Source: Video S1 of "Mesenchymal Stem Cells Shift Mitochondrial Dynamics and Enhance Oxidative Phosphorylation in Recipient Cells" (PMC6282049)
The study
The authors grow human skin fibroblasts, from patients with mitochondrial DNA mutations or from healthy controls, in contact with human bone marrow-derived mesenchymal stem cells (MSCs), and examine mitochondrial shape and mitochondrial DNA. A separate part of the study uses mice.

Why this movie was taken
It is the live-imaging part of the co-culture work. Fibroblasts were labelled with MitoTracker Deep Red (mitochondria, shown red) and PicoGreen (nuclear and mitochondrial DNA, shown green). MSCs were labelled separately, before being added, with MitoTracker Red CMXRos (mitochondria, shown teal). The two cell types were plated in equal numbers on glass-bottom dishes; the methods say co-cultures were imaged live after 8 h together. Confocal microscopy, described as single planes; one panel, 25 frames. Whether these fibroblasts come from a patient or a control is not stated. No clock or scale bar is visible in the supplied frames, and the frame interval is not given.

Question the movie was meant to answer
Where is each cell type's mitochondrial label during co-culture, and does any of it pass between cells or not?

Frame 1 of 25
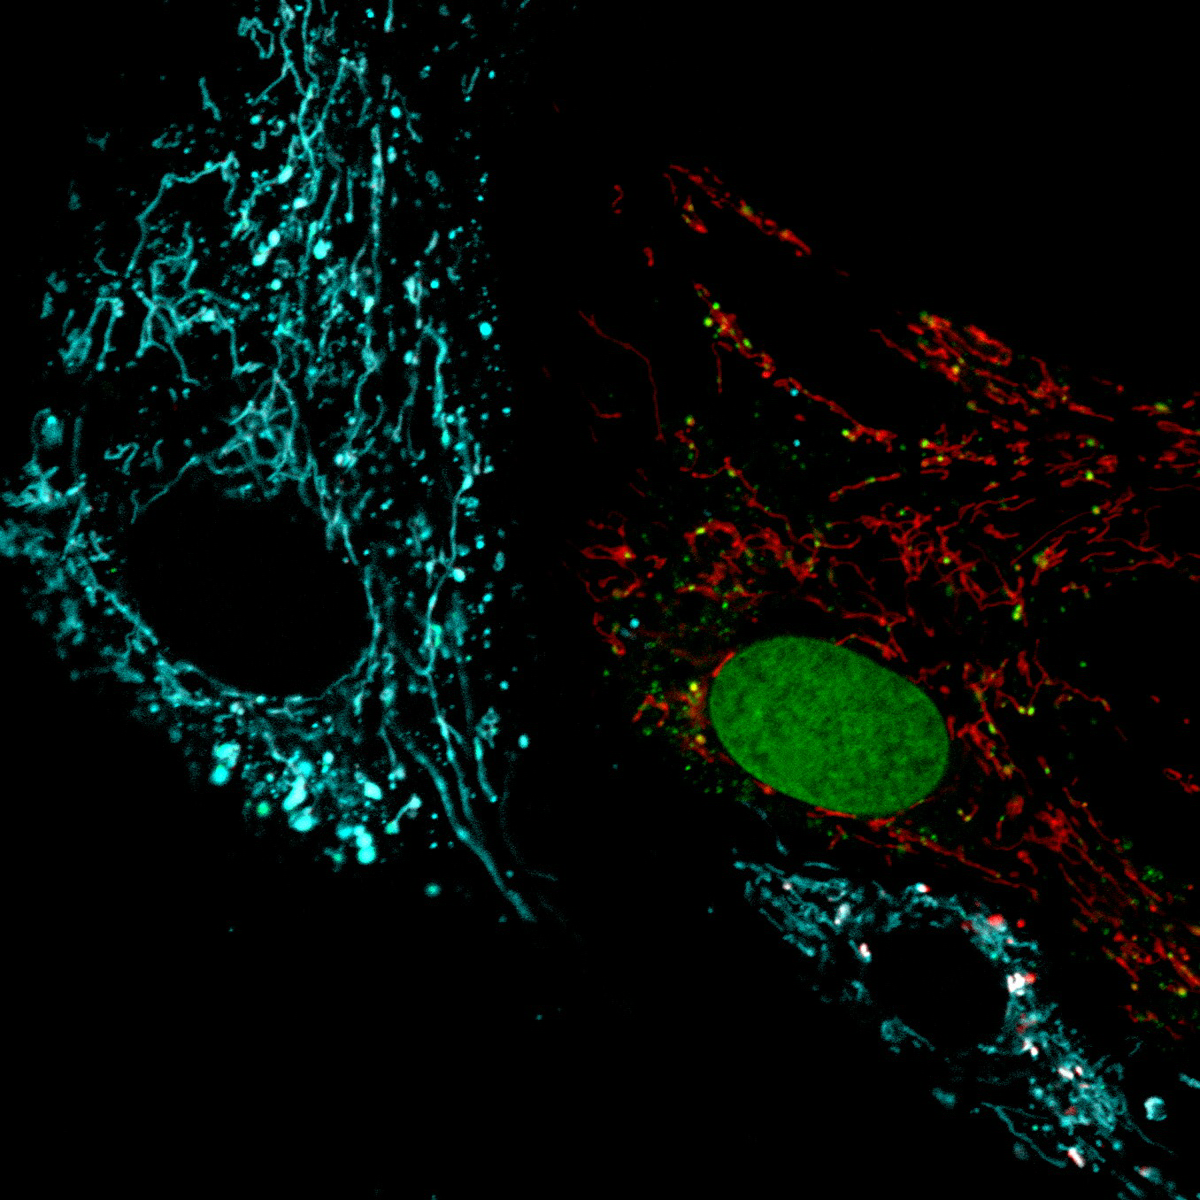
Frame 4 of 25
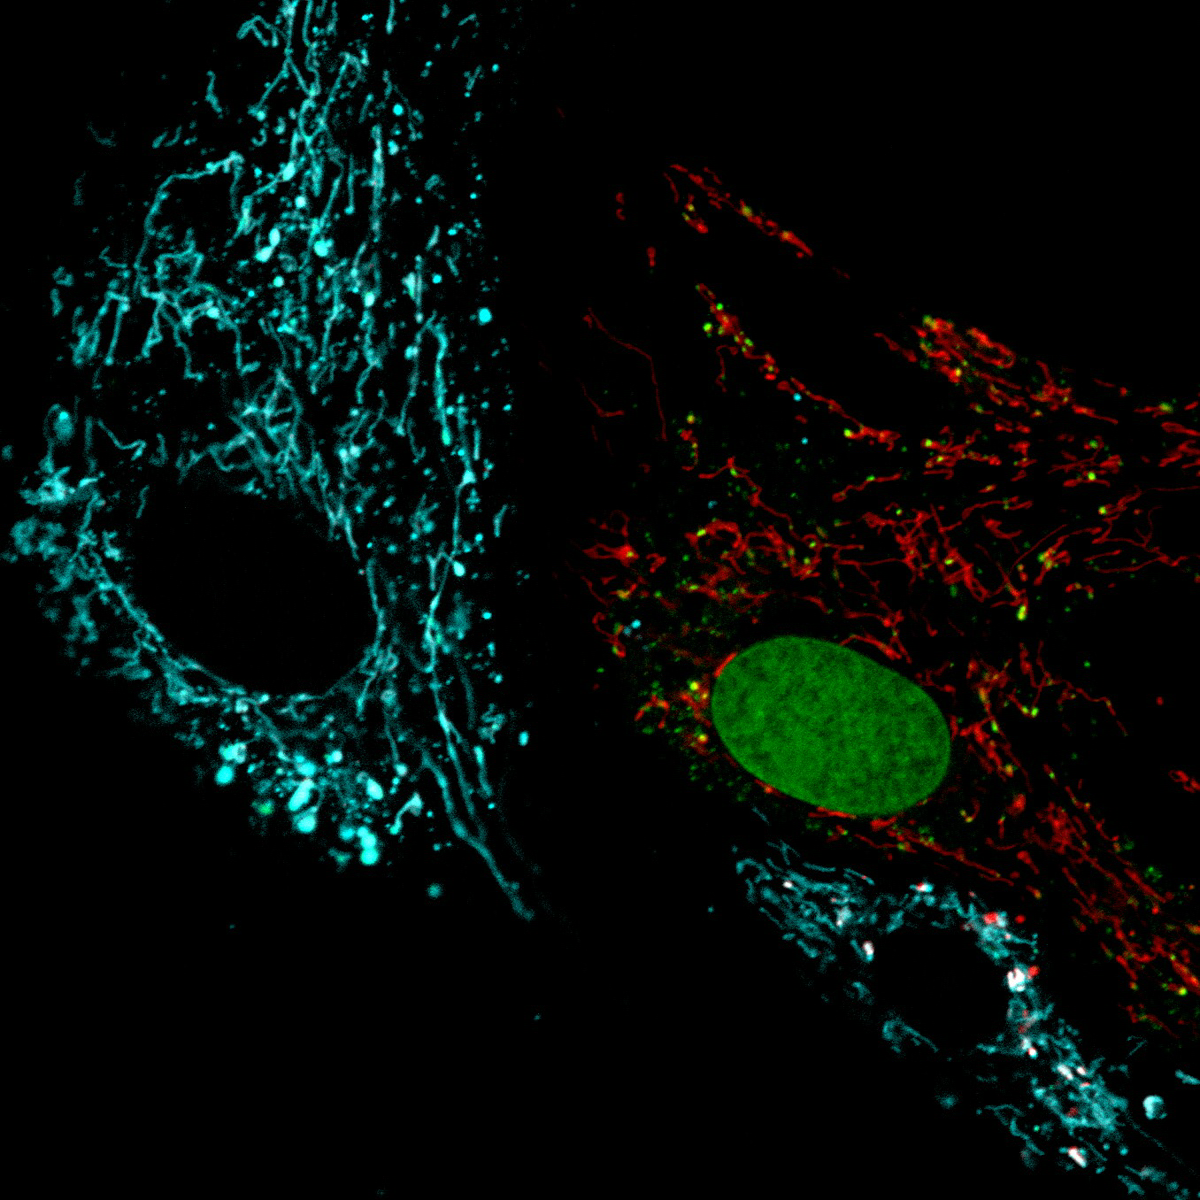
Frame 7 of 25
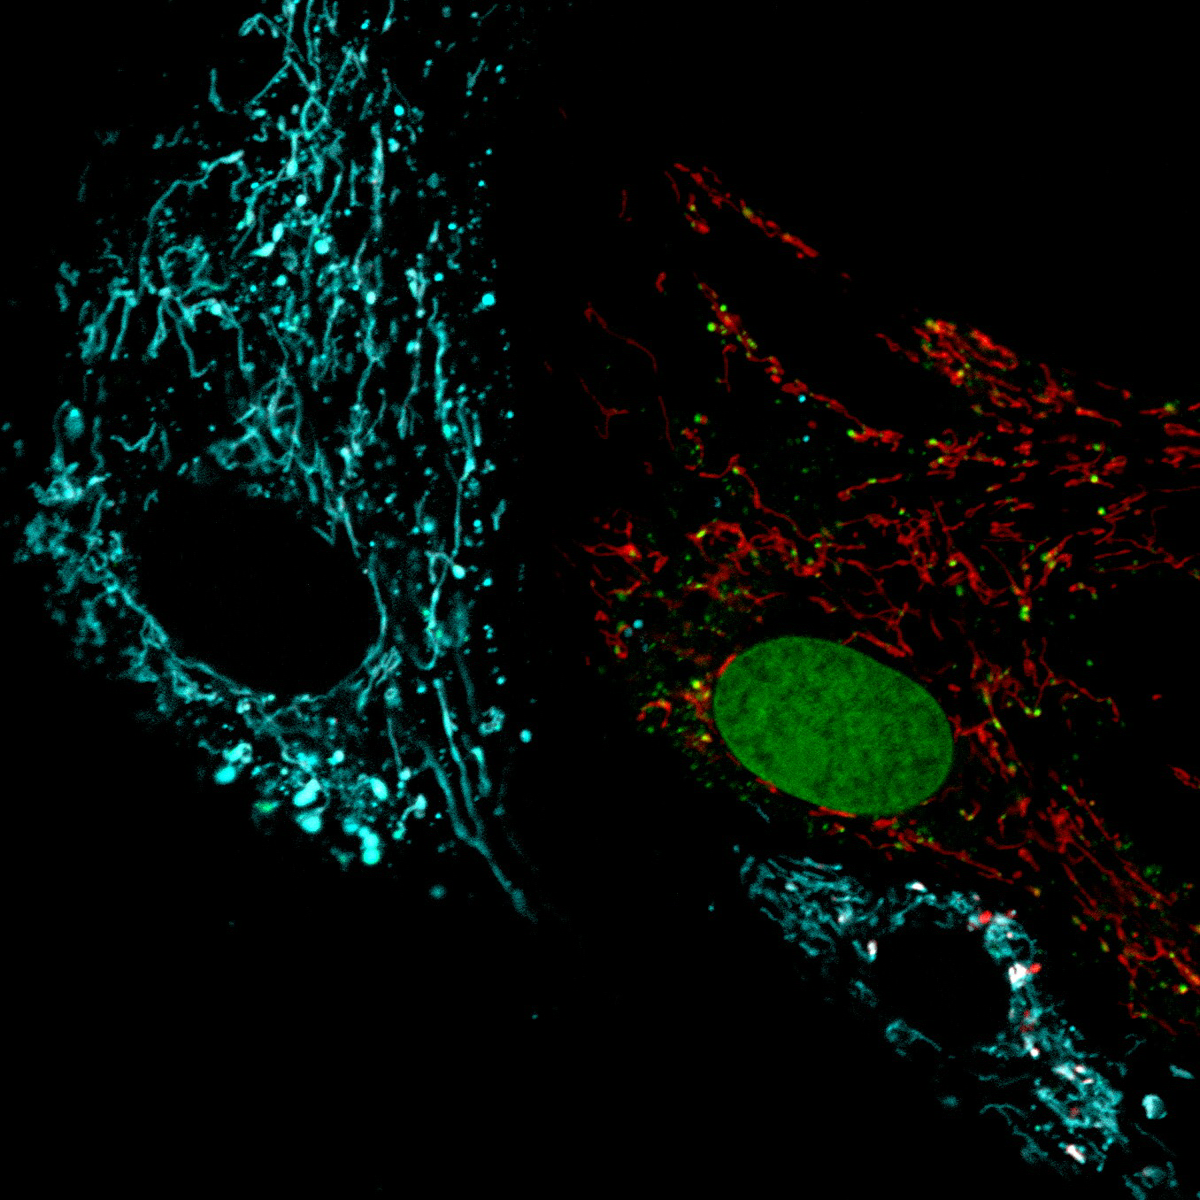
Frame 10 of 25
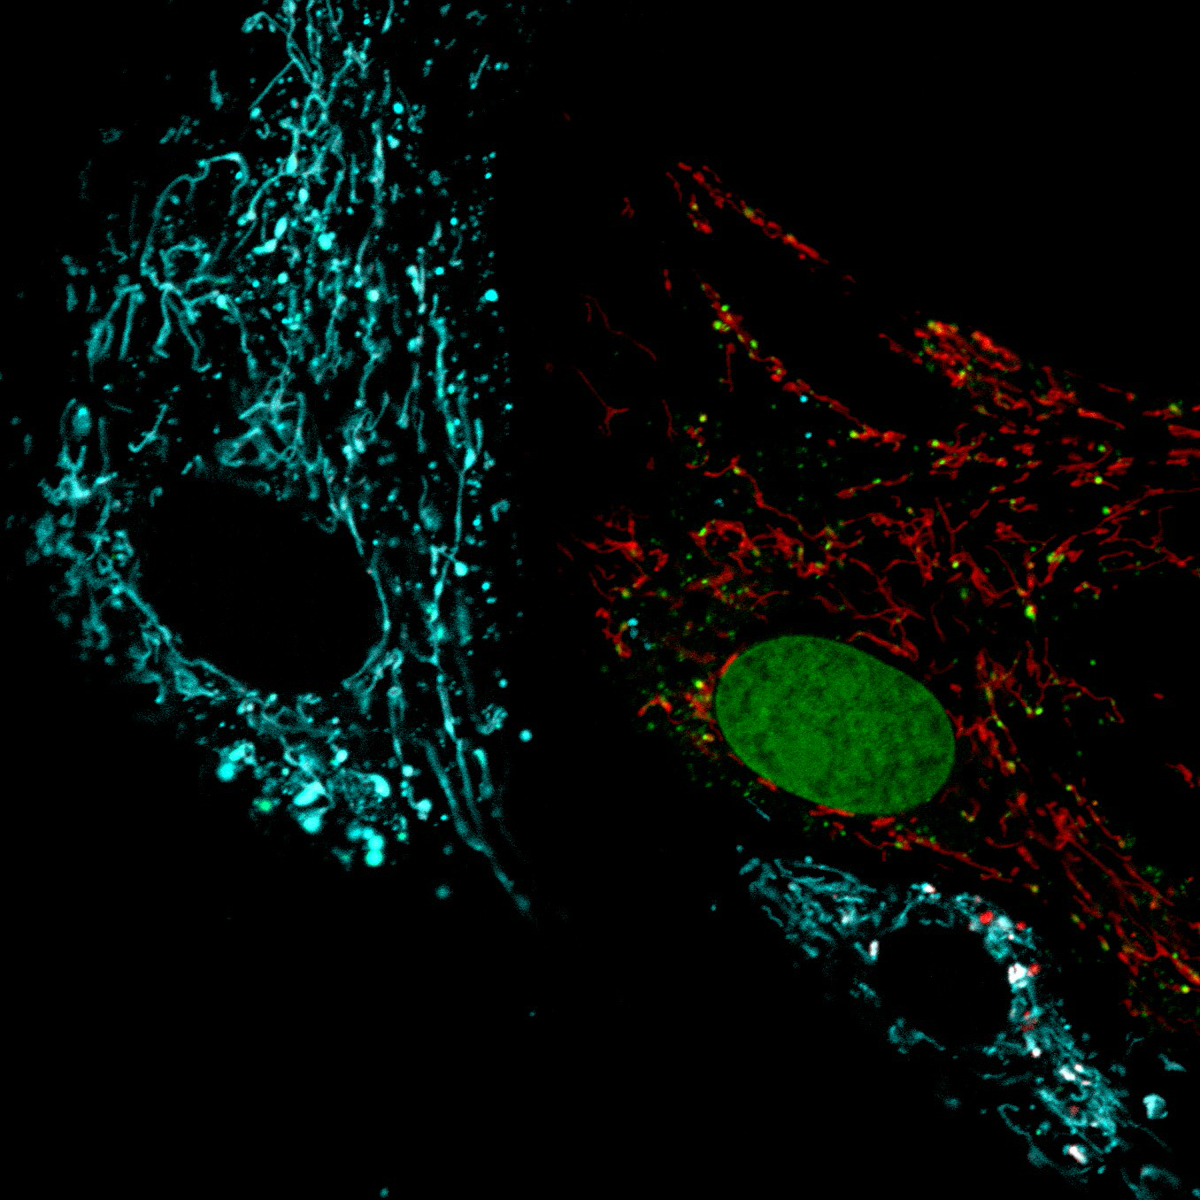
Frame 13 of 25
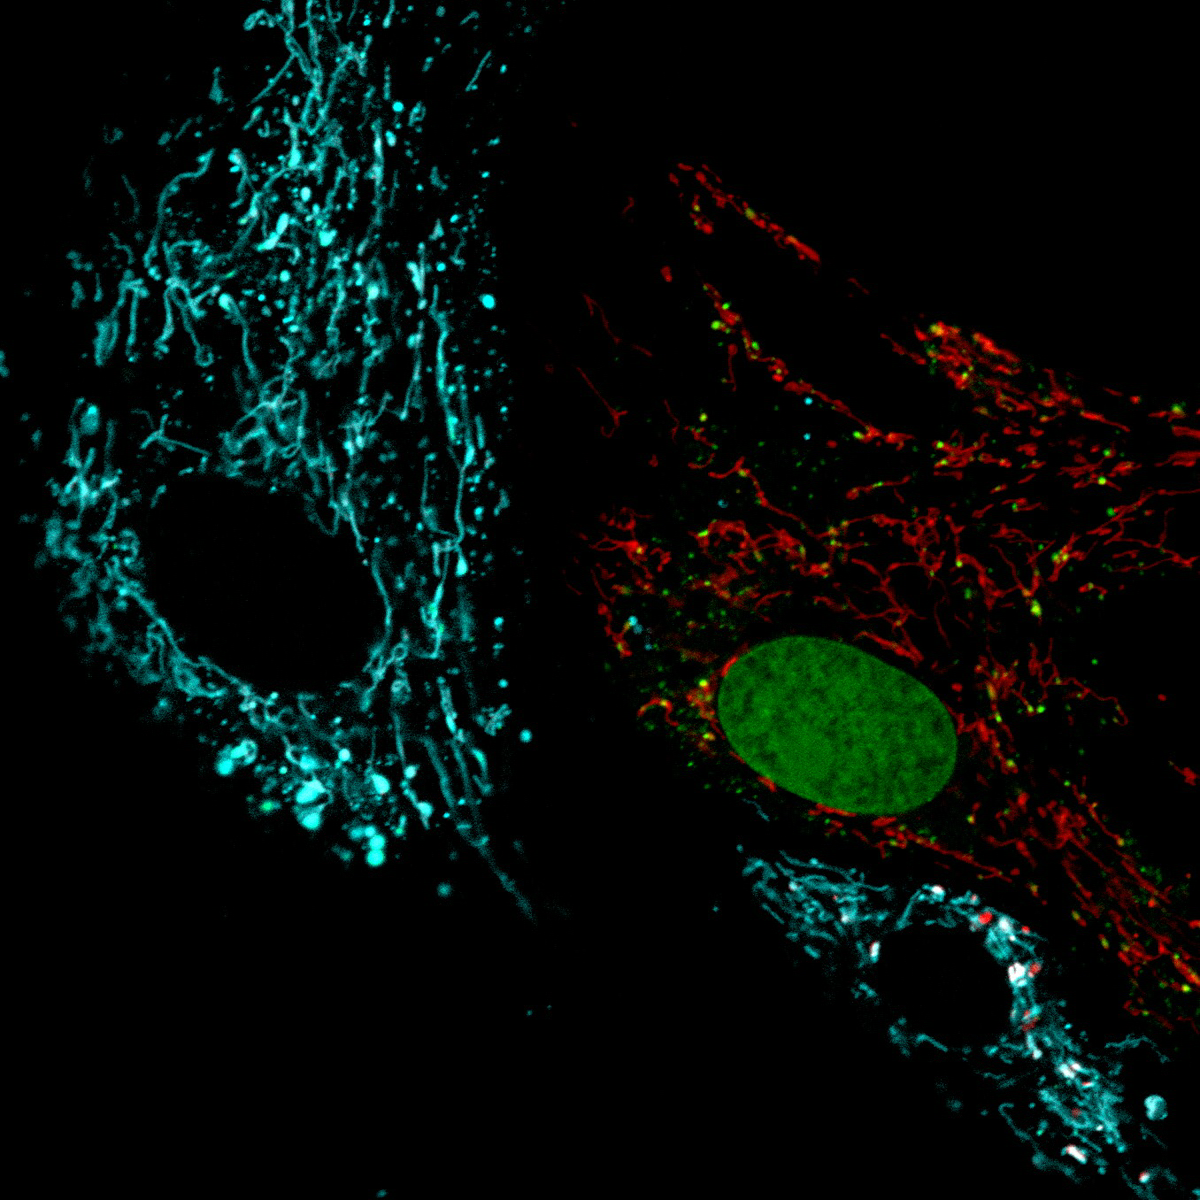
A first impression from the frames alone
Some bodies inside the smaller MSC carry Deep Red with little or no CMXRos. Seen: compact Deep Red-dominant bodies sit directly beside double-labelled bodies in the smaller MSC and persist through all 25 frames, while the surrounding tubules carry mainly CMXRos. Established: free Deep Red that leaked into the medium should enter the MSC's own polarised mitochondria, which already hold CMXRos, and so give double label. Inference: a Deep Red body without CMXRos is better explained by engulfed or transferred fibroblast material, or by dye bound in an endolysosome, than by simple dye uptake into MSC mitochondria. The double-labelled neighbours could then be later stages, in which donor cargo has met MSC mitochondria or lysosomes. A fibroblast process lying over the MSC remains possible, because only single planes are shown.

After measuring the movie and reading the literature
Stem cell holds compact spots of fibroblast dye
In one of the two stem cells filmed, two secure spots carry the fibroblast's mitochondrial dye and little of the cell's own through all 25 frames, but the movie cannot tell swallowed fibroblast material from dye that gathered in a compartment.

What is missing comes first. No genetic tag, lysosome or membrane stain, z-stack or dye-only control exists, so donor origin and compartment are untested. The one available test of donor mtDNA came out against intact mitochondria: PicoGreen marks 9-11% of fibroblast mitochondrial pixels but 0.2-1.6% of unsaturated Deep Red pixels in the smaller MSC.

The observation itself holds, in 1 movie and 1 of 2 MSCs. Two secure bodies keep Deep Red above twice CMXRos in 25 of 25 frames. Body A has core red near 240 with CMXRos 18-53, below its surroundings. Body C is CMXRos-poor rather than free (48-60). Three more bodies are dimmer or less certain. Channels align with zero shift. Both lie inside the MSC footprint on the fibroblast-facing side, 40 and 66 px from the nearest fibroblast mitochondria, against a median of 90 for that cell.

The most useful comparison is the other MSC in the same medium. At the main threshold it has no such body in 25 of 25 frames, while the smaller MSC has a median of 5. Across 15 settings the larger MSC never exceeds one. It does show weak Deep Red along its CMXRos tubules, as leaked dye or crosstalk would give, and as Figure 1B also shows in what looks like the same field. So the bodies are more than even, network-wide uptake. But one cell is compared with one cell, and they differ in size and distance.

Several checks did not support engulfment. MSC tubules come to surround A, but a third of random points inside the MSC are surrounded as well (34-38%). Motion does not separate the MSC from the fibroblast. Neither body gained lasting CMXRos at its core, so the proposed maturation into double-labelled bodies was seen in 0 of 2.

My first choice remains fibroblast material held apart from the MSC network, about 45%. Dye concentrated in an MSC compartment follows at about 33%: MitoTracker dyes, Deep Red included, can move between cells without mitochondria, although in that study they reached recipient mitochondria.

The source paper already presents this video as bidirectional transfer. Its Figures 1-3, S1 and Tables S1-S2 add no test of these bodies. The nearest paper, PMC5482938, saw fibroblast-to-MSC transfer with genetic tags, and segregated donor mitochondria are known in other cells. What is left as new is small: a Deep Red-dominant, CMXRos-poor form in one MSC, and a reason not to pool it with the faint tubular signal as "transfer".

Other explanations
1. Deep Red released as dye and concentrated in an MSC endolysosome or other CMXRos-poor organelle, perhaps through contact: about 33%. For: weak Deep Red lies along the larger MSC's CMXRos tubules and is faint there in Figure 1B, so dye exchange or crosstalk occurs; dye transfer without mitochondria is published. Against: dye spread evenly in the medium should give bodies in both MSCs, and 1 of 2 has them; published transferred dye reached recipient mitochondria. A local or cell-specific dye route is not excluded.
2. Fibroblast process or fragment over or under the MSC: about 14%. For: single plane; the bodies are on the facing side; the third begins outside the teal. Against: A and C lie inside the MSC footprint, 40 and 66 px from the nearest fibroblast mitochondria. Motion is undecided: C's x position correlates 0.86 with the fibroblast nucleus and 0.58 with the white body; steps -0.04 and 0.26.
3. The MSC's own depolarised or degraded mitochondria, or autofluorescence: about 6%. Against for A and C: weak green and blue. Open for white bodies.
4. Registration, scan delay or display clipping: about 2%. Against: zero offset, 25-frame persistence, and results that hold across 15 thresholds.

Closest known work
Nearest: PMC5482938 (opened): Cox8a-GFP MSCs and Cox8a-RFP fibroblasts, transfer seen also from fibroblasts to MSCs. Same pair and direction with a better label. Left as new: only the separate, CMXRos-poor form in 1 MSC, with dye labels.
PMC6282049 (opened; source): claims bidirectional transfer in this movie; no single-label bodies or fate.
PMC13340441 (opened): transferred mitochondria stay outside the host network and are degraded; its introduction cites small, spherical, sometimes perinuclear donor mitochondria as repeated findings. Different cells, genetic tags, EM.
PMC10042539 (opened): macrophage mitochondria stay distinct in cancer cells; 57% not LysoTracker-positive; all negative for Deep Red applied after transfer. Different cells and labelling order.
PMC13030966 (opened): MitoTrackers including Deep Red move from astrocytes to neurons without mitochondria. Supports the dye rival.
PMC10917768 (opened): contact-dependent MitoTracker Red transfer without mitochondria. Supports the dye rival.
PMC9205113 (opened by keyword): MSC-fibroblast co-culture; nothing found on this point.

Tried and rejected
Misregistration: zero offset. Threshold artefact: 15 settings, all 25 frames, result holds. Red-only bodies turning double-labelled: 0 of 2 (A core B 51 to 31, C 52 to 54); B beside C rises 169 to 243, but that window may include the neighbouring white body. Tubule wrapping of A as evidence of engulfment: withdrawn, since 34-38% of random interior points score as high; it supports only a position within the MSC footprint. Co-motion: inconclusive. PicoGreen as proof of donor mtDNA: against; a few puncta beside C and D only. Converse: 5-7 small CMXRos-dominant objects per sampled frame outside both MSC footprints (10 in frame 7), several of them lasting in the fibroblast; equally dye-based, some may be debris. Crosstalk as the cause of A and C: rejected, because they are red where CMXRos is low. For weak tubular Deep Red, leaked dye and crosstalk were not separated.

